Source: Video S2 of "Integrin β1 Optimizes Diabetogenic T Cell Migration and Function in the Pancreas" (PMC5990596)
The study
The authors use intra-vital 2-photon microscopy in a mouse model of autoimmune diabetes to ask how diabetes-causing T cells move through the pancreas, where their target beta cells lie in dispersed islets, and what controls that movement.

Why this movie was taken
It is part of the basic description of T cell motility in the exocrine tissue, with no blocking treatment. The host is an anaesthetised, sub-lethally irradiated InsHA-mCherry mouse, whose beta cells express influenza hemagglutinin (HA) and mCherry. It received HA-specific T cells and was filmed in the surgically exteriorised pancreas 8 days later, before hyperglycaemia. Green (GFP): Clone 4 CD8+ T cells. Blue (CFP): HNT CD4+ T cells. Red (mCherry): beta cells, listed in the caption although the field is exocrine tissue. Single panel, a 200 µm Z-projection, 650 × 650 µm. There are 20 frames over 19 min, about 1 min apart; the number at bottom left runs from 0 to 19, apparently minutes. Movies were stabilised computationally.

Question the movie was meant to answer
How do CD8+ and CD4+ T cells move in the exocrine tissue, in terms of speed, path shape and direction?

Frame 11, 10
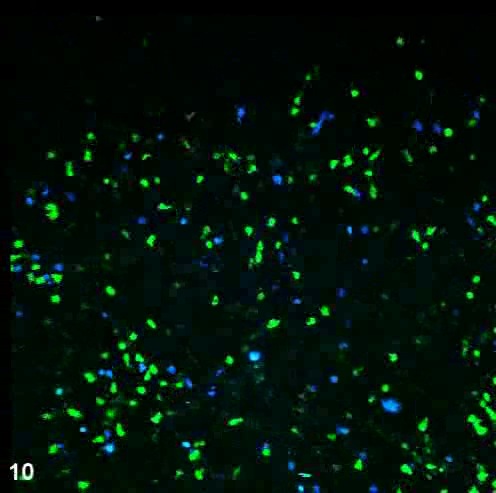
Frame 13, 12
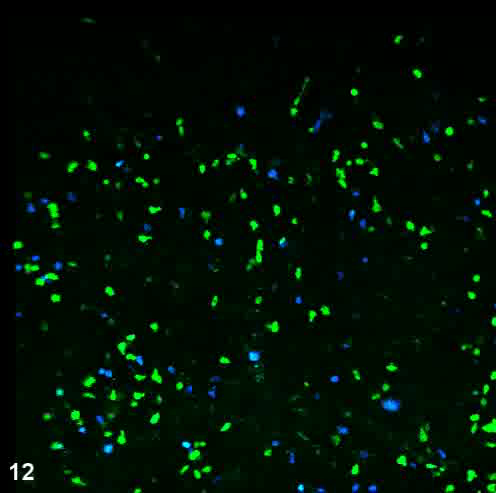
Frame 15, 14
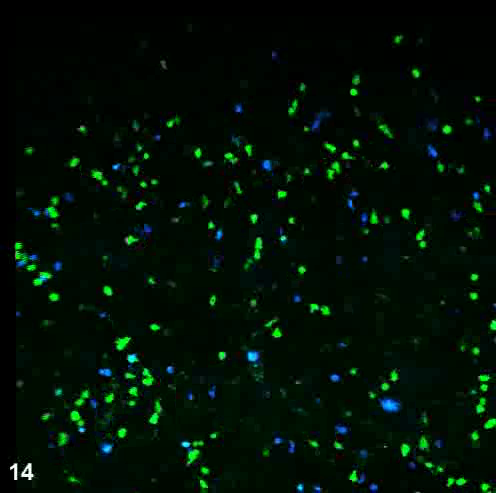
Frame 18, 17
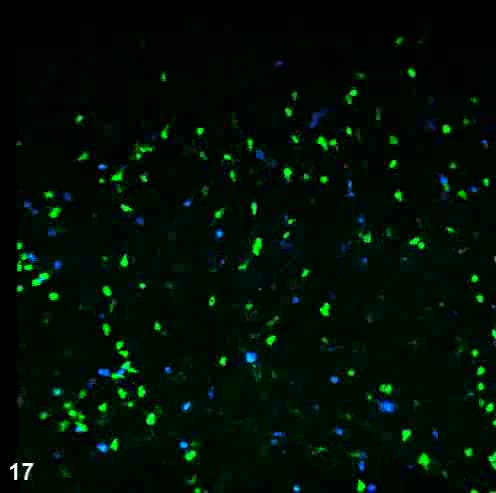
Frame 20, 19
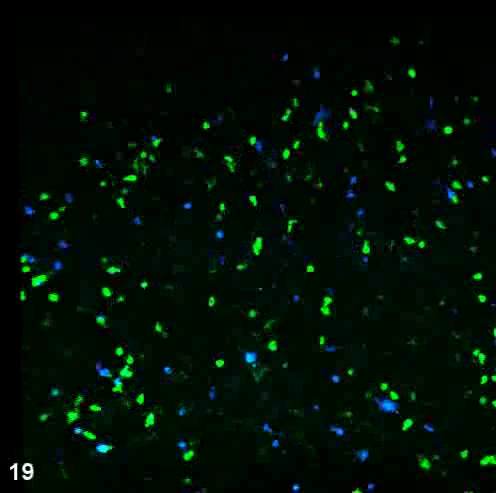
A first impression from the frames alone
A CD4+ cell reuses a CD8+ cell's route and makes a nearly straight run of about 170 µm. Seen in the earlier tracking: the CD4+ cell trailed the CD8+ cell by about 40 µm at clock 8, passed over almost the same positions minutes later, and travelled beside it to clock 19. Neighbours meanwhile moved in other directions or stood still. Inference: the route, not the partner, is probably what the two share. Less conventional options are a trail left by the first cell, such as opened matrix or deposited membrane or chemokine, or true pursuit. Reuse by cells of different lineage, with different antigen receptors, suggests that the guidance does not depend on antigen.

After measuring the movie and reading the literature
Two T cells take one line, minutes apart
In a mouse pancreas under autoimmune attack, one helper T cell ran along the line a killer T cell had taken up to six minutes earlier and caught up with it, the only long case among 122 moving cells; why they shared the line could not be tested.

The cause of this event cannot be tested here: the movie has no vessel or fibre label and no depth. What can be shown is the event itself, once, among 122 mobile tracks.

A blue CD4+ cell near the upper right travels 166 µm net in 16 min with straightness 0.96. From frame 11 it runs within 5 µm of the line a green CD8+ cell took earlier, passing each point first 6 min later, then 4, then 1-2. The gap closes from 40 µm at clock 8 to 8 µm at clock 19. Both cells are tracked without a break, in different colours, and residual drift is small. They move in single file until the last few minutes.

Is it coincidence? I shifted every track sideways by 12-35 µm, 150 times. The real longest retraced stretch is 96 µm; the shifted maximum is 70 µm. Planted followers were found 78 times in 80. So this pair stands out. The habit does not: runs of 15 µm or more number 7 against 6.6 expected, and of 25 µm or more 1 against 1.8. A stricter version gave 1 event against 1.0. The first reader's refutation criterion is therefore met for the field as a whole.

Why did they share the line? My best guess, about 55%, is one pre-existing guide. The CD4+ cell came in from the side, already fast, changed speed little on joining (10.3 to 11.2 µm/min), and closed in because it was the faster walker. Guides exist in this tissue: in Video S3, beside labelled fibres, cells passing the same place minutes apart head the same way (cosine 0.85-0.89), and the authors report guidance by vessels and matrix. Several measurements go against it. Cells in this movie show no shared axis at close range, no third tracked cell used the route, the fine bends do not demonstrably match, and even in S3 the event count shows no excess. Chance, including cells at different depths, keeps about 32%. A trail or pursuit is not excluded.

The claim that guidance is independent of antigen is untested: both receptors recognise hemagglutinin, and antigen was not varied.

Fig. 1E plots this movie's tracks without marking a pair. Collagen conduits for CD8 cells, with tunnel reuse suggested, are described in tumours. What is left as new is one measured retracing by a cell of another lineage. The original z-stack would separate chance from a shared line; a fibre or vessel label would separate structure from trail.

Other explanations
1. Chance overlap of two persistent cells, possibly at different depths: about 32%. For: counts of shared runs up to 40 µm are at chance; the focal CD4 track, shifted 8-60 µm, still makes a run of 60 µm or more in 2% of trials; its heading needed only about a 9° bend. Against: 0/150 shifted sets reach 96 µm; straight extrapolation of its heading misses by 17 µm. Depth not testable.

2. Trail left by the leader (opened matrix, membrane, chemokine): about 6%. For: same direction, lag up to 6 min. Against: no clear speed-up on joining; no excess of followers among 122 mobile tracks. One event cannot separate trail from structure.

3. Pursuit, or a common cue: about 6%. For: the gap closes almost throughout. Against: the difference in speed (10.8 v 7.4 µm/min) accounts for the closing; the paper finds uniform directions over whole fields. Weak same-direction alignment of neighbours in this movie (cosine 0.39 under 4 µm) would fit it, but falls to 0.0 under 6 µm with faster cells, longer lags and the focal pair removed.

4. Artefact (drift, spliced frames, identity swap): about 1%. Different colours, unbroken tracks, residual shift 2.2 µm or less per frame.

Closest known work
PMC5990596 (source, opened): same movie; T cells of this model move along vessels and matrix fibres. Differs: no time-lagged reuse of one path in the passages read.

PMC4600956 (opened in passages): nearest outside paper. CD8 T cells in human tumour slices follow collagen, often between two fibres 'as if confined into a conduit'; the authors suggest T cells might use tunnels made by other cells, citing macrophages. Differs: human tumour, CD8 only, no leader-follower pair in the passages read.

PMC5778106 (opened in passages): same group and model; CD4/CD8 motility and contacts in exocrine pancreas. Differs: no route sharing in the passages read.

PMC3438460 (listing only): reticular cells as guidance path in lymph node. PMC9091308 (listing only): trails used by breast cancer cells.

Left as new: a single measured CD4-after-CD8 retracing in living pancreas.

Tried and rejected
- General route reuse: no excess over shifted tracks. The projection dilutes this test, so a weak tendency could be missed.
- Lagged direction alignment as support: polar cosine 0.39 under 4 µm, but no shared axis (cos2 0.02), and 0.0 under 6 µm with the stricter filter and focal pair removed. Rejected.
- Loss under integrin blockade: too few close passages. The RGD panel, if anything, runs the other way (cosine 0.8 under 4 µm, 2 pairs; 1 event, p 0.04); that panel is noisy. No claim.
- Shared fine bends as proof of a fibre: correlation 0.12, n = 8.
- S3 event count as a positive control: 2 v 1.44, not an excess; only the alignment measure finds the fibre guidance there.
- Scripts in checks failed and were replaced.

